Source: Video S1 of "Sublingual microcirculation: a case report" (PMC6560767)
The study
A single-patient report on bedside imaging of the small blood vessels under the tongue in intensive care. The patient is a 58-year-old woman, filmed the morning after emergency bowel surgery for a volvulus, while ventilated, under reduced sedation, and receiving noradrenaline and intravenous fluids.

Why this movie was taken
Her sublingual microcirculation was measured as part of an ongoing study. Five videos were taken and the three best were analysed offline for vessel density and flow; this is recording 1. A separate video from a member of the study team serves as comparison. The movie is a single greyscale view through the mucosa of the sublingual fold, taken with a handheld CytoCam incident dark field (IDF) microscope. No dye or label is mentioned; in this type of imaging, haemoglobin in red blood cells absorbs the light, so blood-filled vessels look dark on a paler background. Black borders in the last frame are probably from image alignment, but this is not stated. Frame interval and scale are not given, and no clock or scale bar is visible in the frames shown.

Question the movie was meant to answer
How does blood move through the sublingual small vessels of this patient, and in which vessels?

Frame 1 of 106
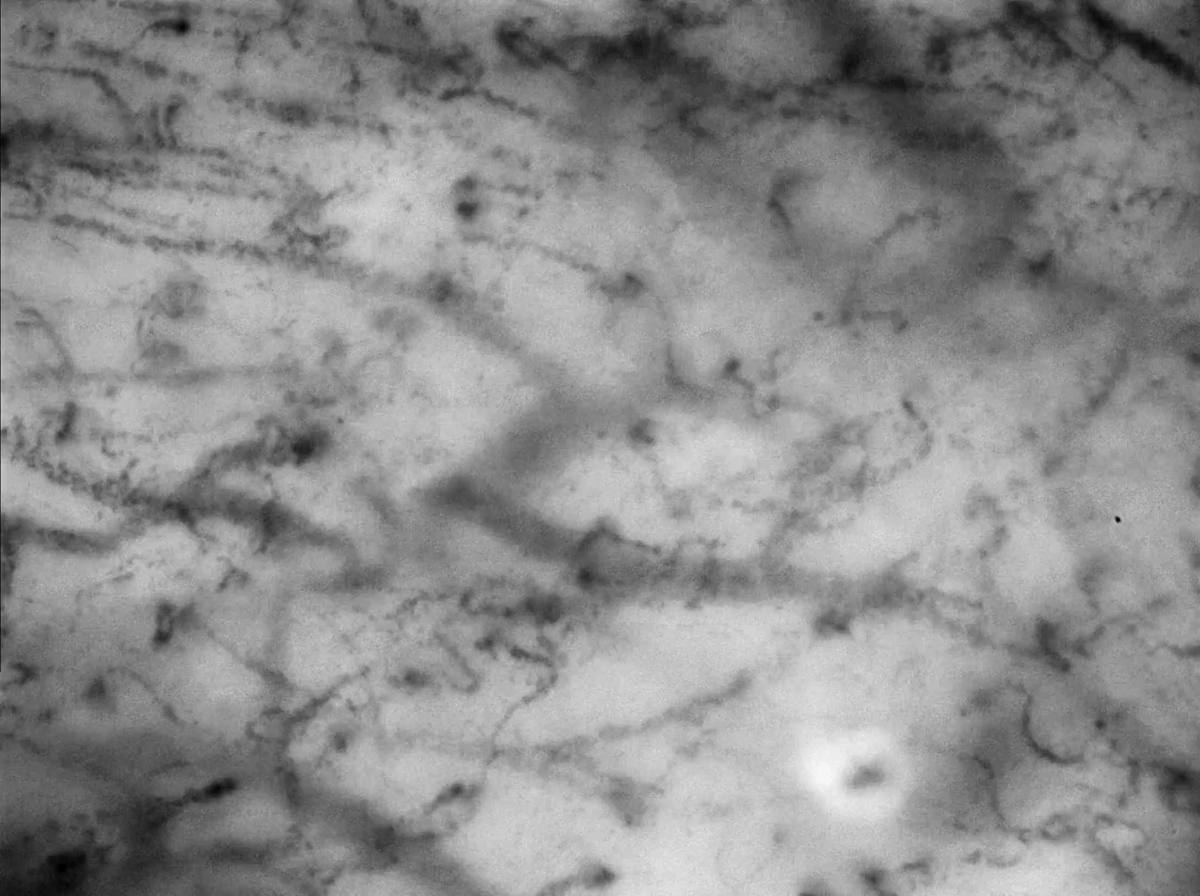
The sublingual mucosa is fed by arterioles that branch into capillaries about one red cell wide, where oxygen leaves haemoglobin for the tissue; venules then collect the blood. Contrast comes from haemoglobin, so the movie shows red-cell columns rather than vessel walls, and a capillary holding only plasma would be invisible. In health, capillary flow is usually continuous, set by arteriolar tone, driving pressure and blood viscosity. Here noradrenaline, fluids, ventilation and recent bowel surgery could all alter it, and normal arterial pressure would not guarantee that every capillary is perfused. The recording asks which vessels carry moving cells, and how.

At this moment the network contains blood across the whole field. Broad, soft-edged trunks join and branch through the middle; they are probably venules lying below the focal plane. Finer vessels, many of capillary size, run as thin lines, hooks and small tufts, probably loops rising toward the epithelium. Many look grainy or beaded, as in the close-up, which suggests red cells or small clumps separated by plasma. That could mean low or uneven haematocrit, or slow flow with aggregation, but one still frame cannot separate these or show whether, or in which direction, any cell is moving.

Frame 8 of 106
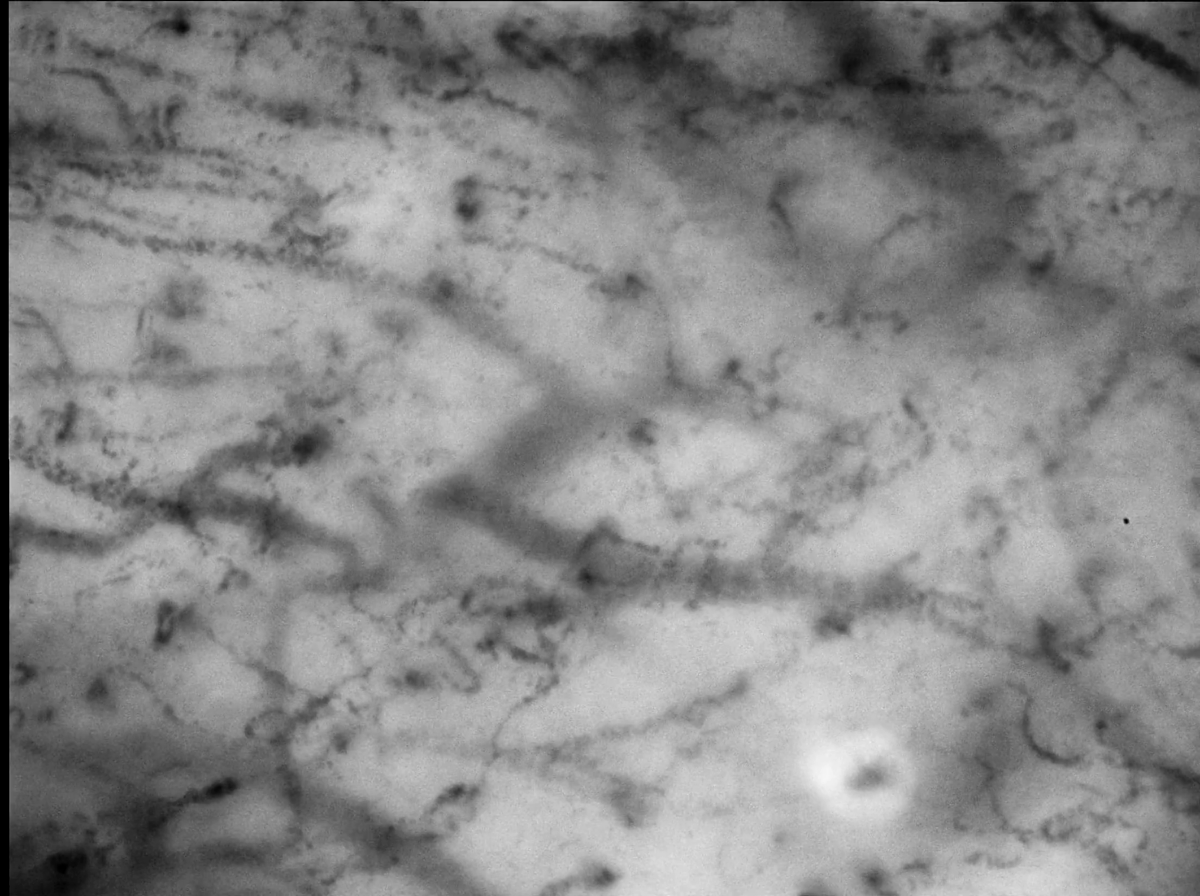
Red cells are moving, but at very different speeds in neighbouring vessels, while the same paths stay filled. The fastest run in a few thin capillaries that hardly stand out in a single view. In a looped capillary below the central trunk, cells and pale plasma gaps run round the loop by about one red-cell width per frame, taking the field as the instrument's usual 1.55 mm (PMC4512989). The thin winding capillary below the trunk and a polygonal capillary loop past the trunk's far end also carry streaming cells. In the short, broad vessel beside the coarse-grained branch, cells move away from the fork at perhaps a quarter of a cell width per frame. In the branch itself the clumps slide the same way by less than half a cell width over the whole interval, and the long beaded vessel shows no travel.

Oxygen supply is therefore probably uneven between vessels lying side by side. The graininess shows unevenly packed cells, and slow, low-shear flow can let them aggregate. With no frame interval, absolute speed cannot be given.

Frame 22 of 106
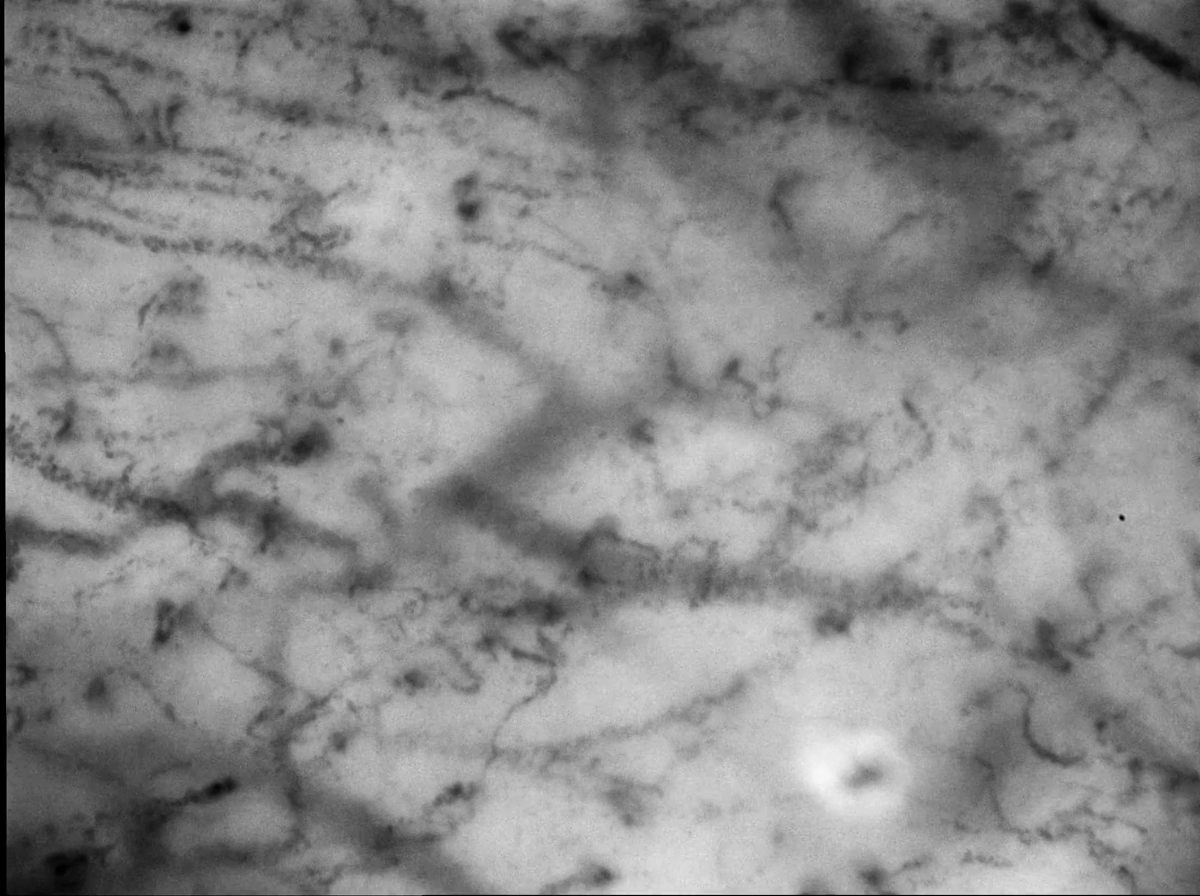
Red cells in the coarse-grained branch slide away from the fork as intact clumps, by between one and two cell widths over this interval, so the branch is sluggish but not stagnant. The short, broad vessel beside it carries cells away from the fork several times faster, and grain in the fork's lower limb moves toward the junction. The fork therefore divides incoming blood, at least at present, instead of simply collecting it as a venular confluence would. The long beaded vessel barely shifts.

The central trunk's grain beyond the small loop crossing it also edges away from that loop, while the loop itself stays still, so the trunk's smoother upstream part is probably only deeper and blurred.

The looped and winding capillaries keep streaming, and the hooked tuft is perfused too: late in the interval a pale plasma gap enters the lower end of its outer limb. Flow is thus present but very uneven, and nothing shows a change in arteriolar tone.

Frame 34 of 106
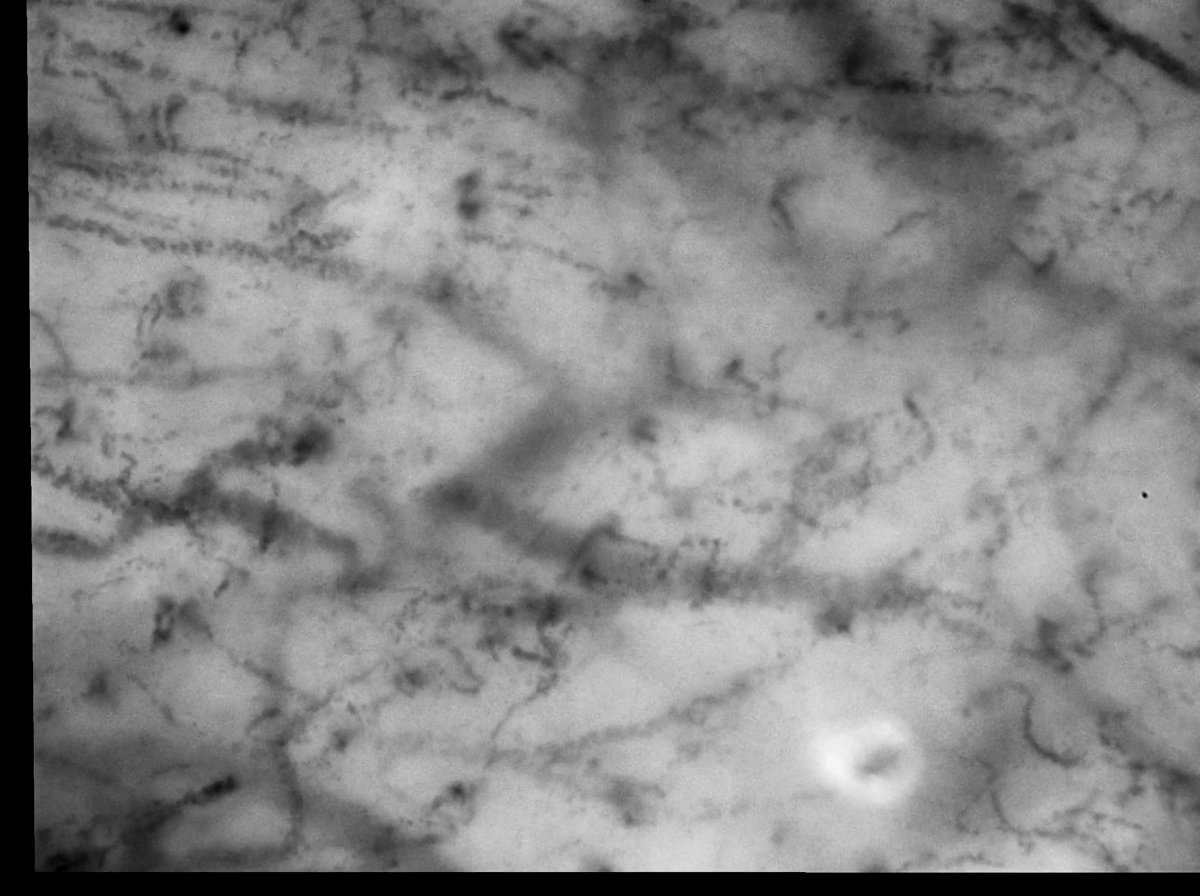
Red cells in the coarse-grained branch speed up and then stop abruptly: the clumps slide about three cell widths farther from the fork, and near the end they almost halt. The mucosa slips under the probe at about the same moment, so a change in contact pressure is a plausible cause, though timing alone cannot prove it. The short, broad vessel continues to carry cells away from the fork, and a paler, cell-poor stretch starts into it from the junction. The fork's lower limb goes on supplying that junction.

In the hooked tuft a plasma gap climbs the outer limb toward the tuft's head, and cells close in behind it. That gives this capillary a direction and shows that its steady outline had hidden flow. The looped and winding capillaries keep streaming, while the long beaded vessel hardly moves.

In other microvascular beds, branching distributes red cells unequally through plasma skimming; the paler stretch entering at this branch point would fit that, and open vessels could then still deliver oxygen unevenly. A noradrenaline effect cannot be inferred.

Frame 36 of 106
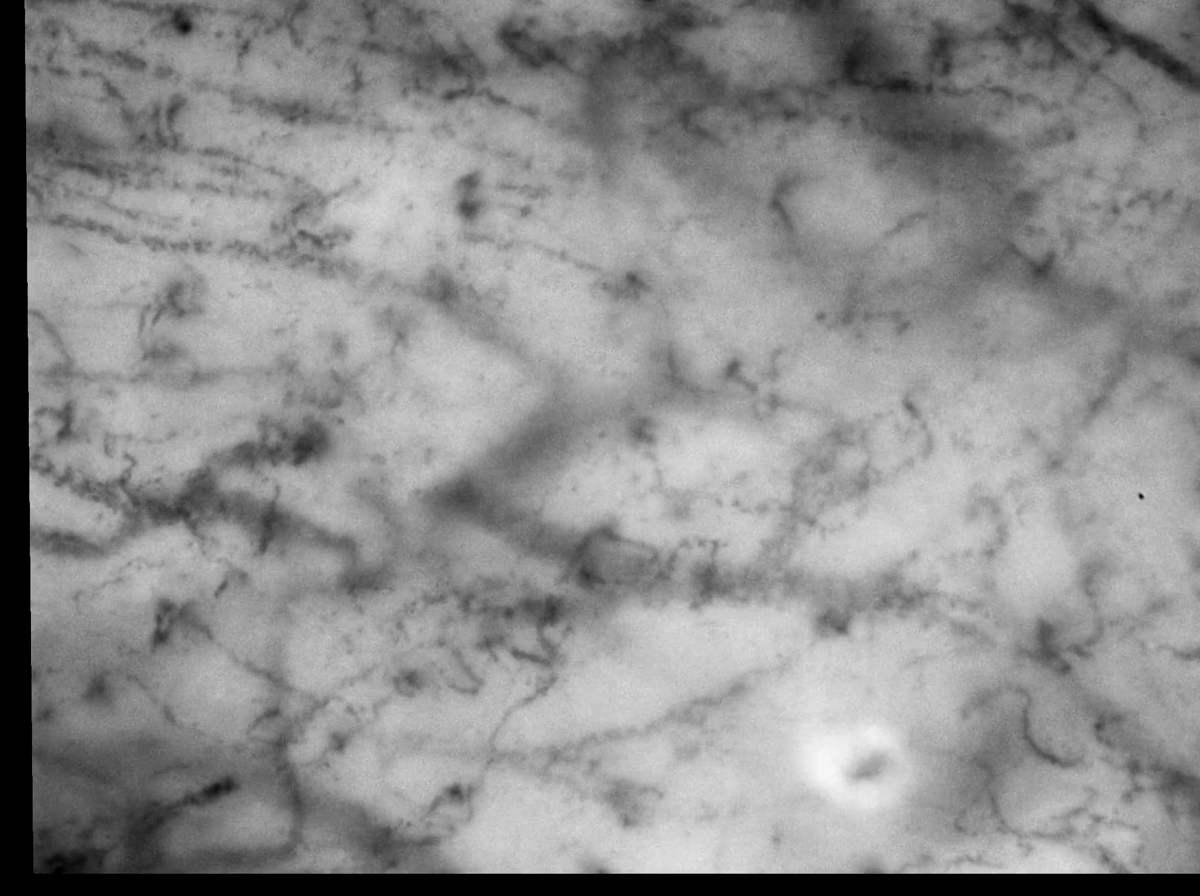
Red cells in the coarse-grained branch are now almost at rest: over these two frame steps the clumps keep their arrangement, having just halted. Neighbouring vessels do not share the halt. Cells in the short, broad vessel continue away from the fork by about a quarter of a cell width per frame, and those in the looped and winding capillaries advance by roughly a cell width or a little less. The halt is therefore local, not a general stop in flow, which points to local resistance or pressure more than to a fall in arterial supply.

Grain in the central trunk beyond its crossing loop moves on by rather more than half a cell width, while the loop itself stays still. In the hooked tuft the limbs are filled again. Because the looped and winding capillaries keep nearly the same outline while cells stream through them, a constant outline in the other tufts cannot be taken as stasis. No capillary visibly closes, and the frame interval remains unknown, so these steps do not give speeds.

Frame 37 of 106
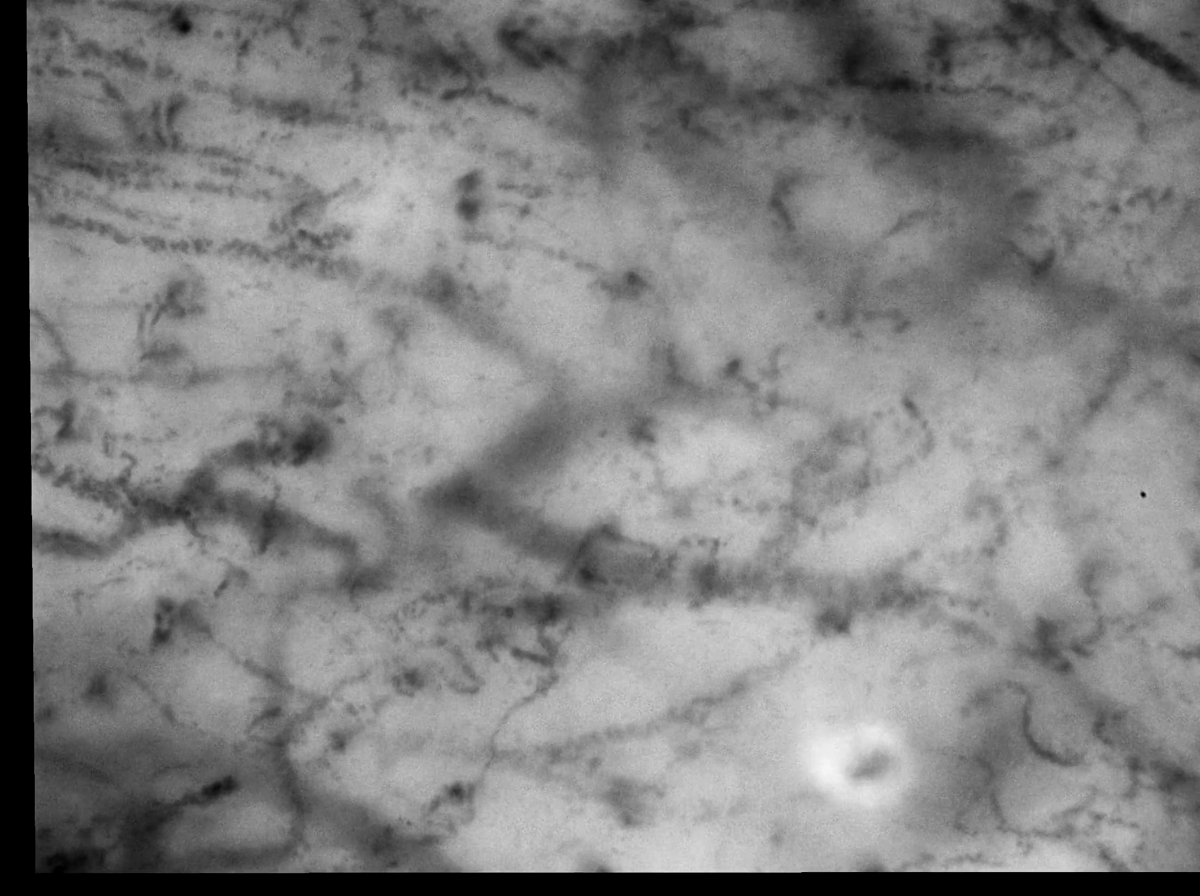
Red cells keep streaming through the fast capillaries over this single frame step, advancing by roughly a cell width or less, while the clumps in the coarse-grained branch stay where they halted. The slightly different grain in that branch comes with a fall in overall brightness and a small change in focus, so it is not cell movement.

Below the fork, the beaded capillary that continues from the looped capillary carries its cells toward the wider, blurred vessel, by nearly a cell width in this step and in the same direction as in the frames before. This supports the reading of that vessel as a postcapillary venule collecting capillary blood. The thin vessel running from the paired-limb tuft meets the same venule from the other side but shows no travel, and the tuft's limbs keep their columns. Two capillaries reaching one venule are thus perfused unequally, although very slow flow in the second would not show in one step.

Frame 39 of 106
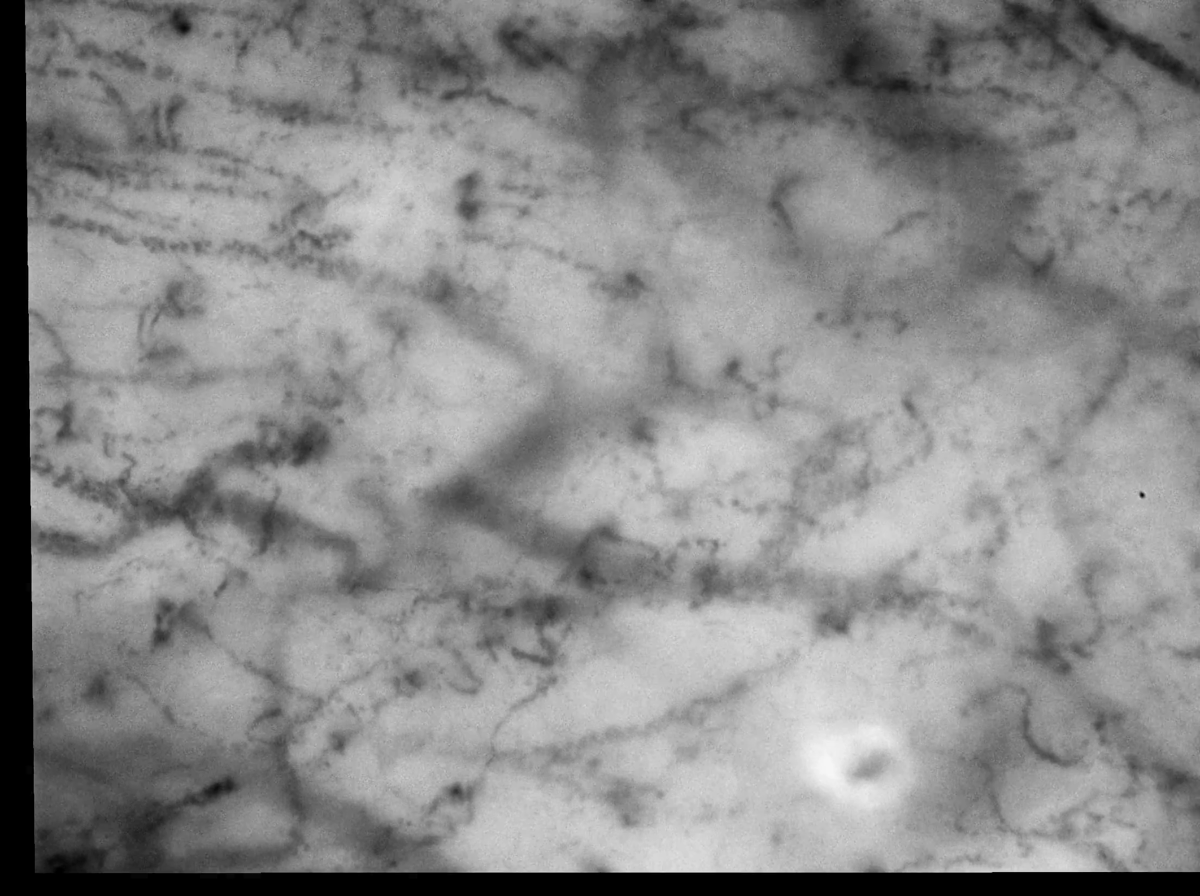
Red cells separate further into moving and near-halted groups. In the coarse-grained branch the clumps hold their order and shift by no more than a small fraction of a cell width. In the short, broad vessel beside it cells continue away from the fork, and the fork's lower limb still delivers cells to the junction. The looped and winding capillaries keep streaming, at somewhat less than a cell width per frame.

In the long beaded vessel, the pale stretch between two runs of cells was already there in earlier frames and has not moved, so it is not a new gap passing with the blood. Its cells are probably almost standing still, with plasma between them, or the breaks mark bends that take the vessel out of focus.

Such contrasts over a short distance mean that one feeding pressure is being spent very differently in adjoining paths. A brief interval like this cannot show whether noradrenaline contributes.

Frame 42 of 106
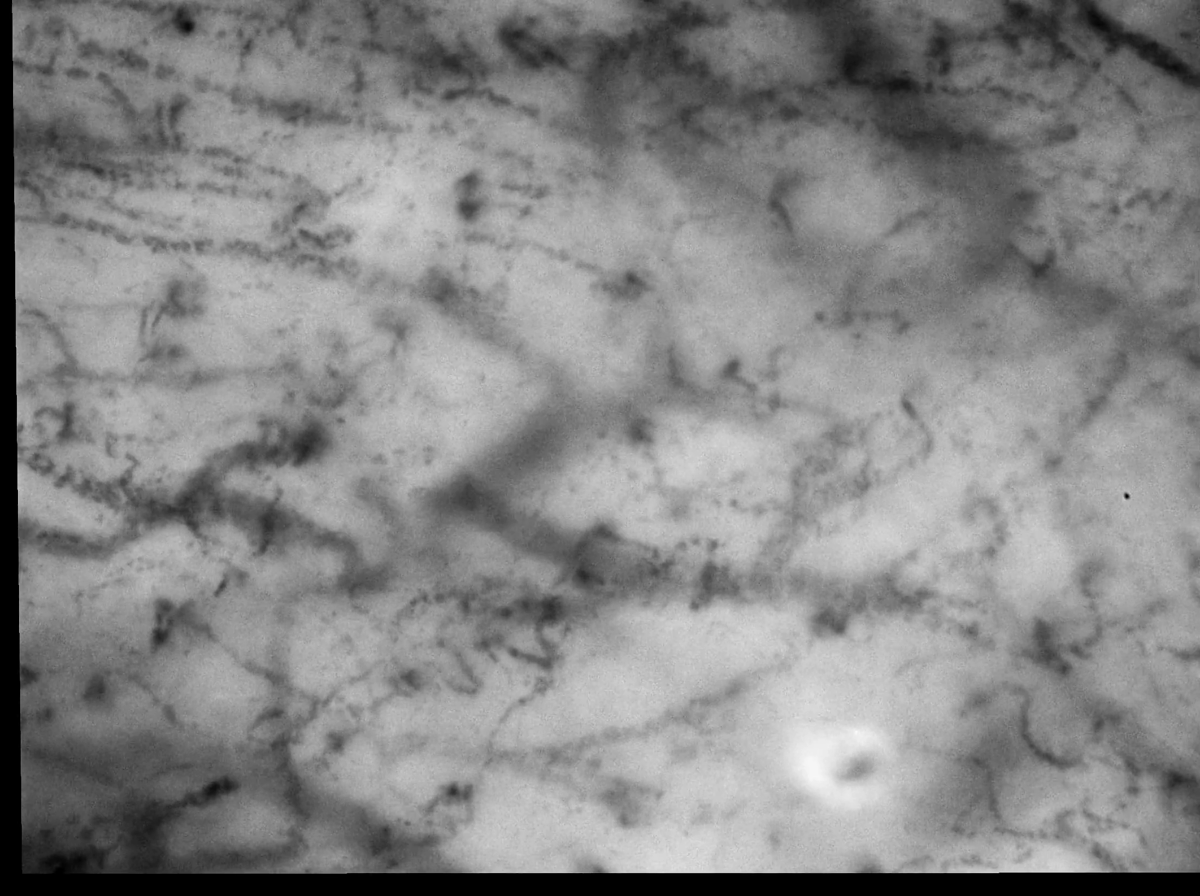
Red cells in the central trunk lurch forward. Beyond its crossing loop, the grain moves on by about one and a half cell widths over these three frame steps, and the dense clump beside the dark bar crossing the trunk spreads farther downstream, while that bar's foot, the crossing loop and the nearby lumps keep their places. The mucosa slips under the probe at the same time. In a low-pressure venule, a change in contact pressure could shift blood like this; the large venules are known to become sluggish, alternating or even reversed when a probe presses on them (PMC2556744). The match in timing is only suggestive.

The coarse-grained branch stays almost at rest, so the jump is not shared by every slow vessel. Cells still leave the fork through the short, broad vessel and stream through the looped and winding capillaries. The pale breaks in the long beaded vessel remain where they were, which fits near-halted cells or fixed bends.

Nothing points to a change in arteriolar tone.

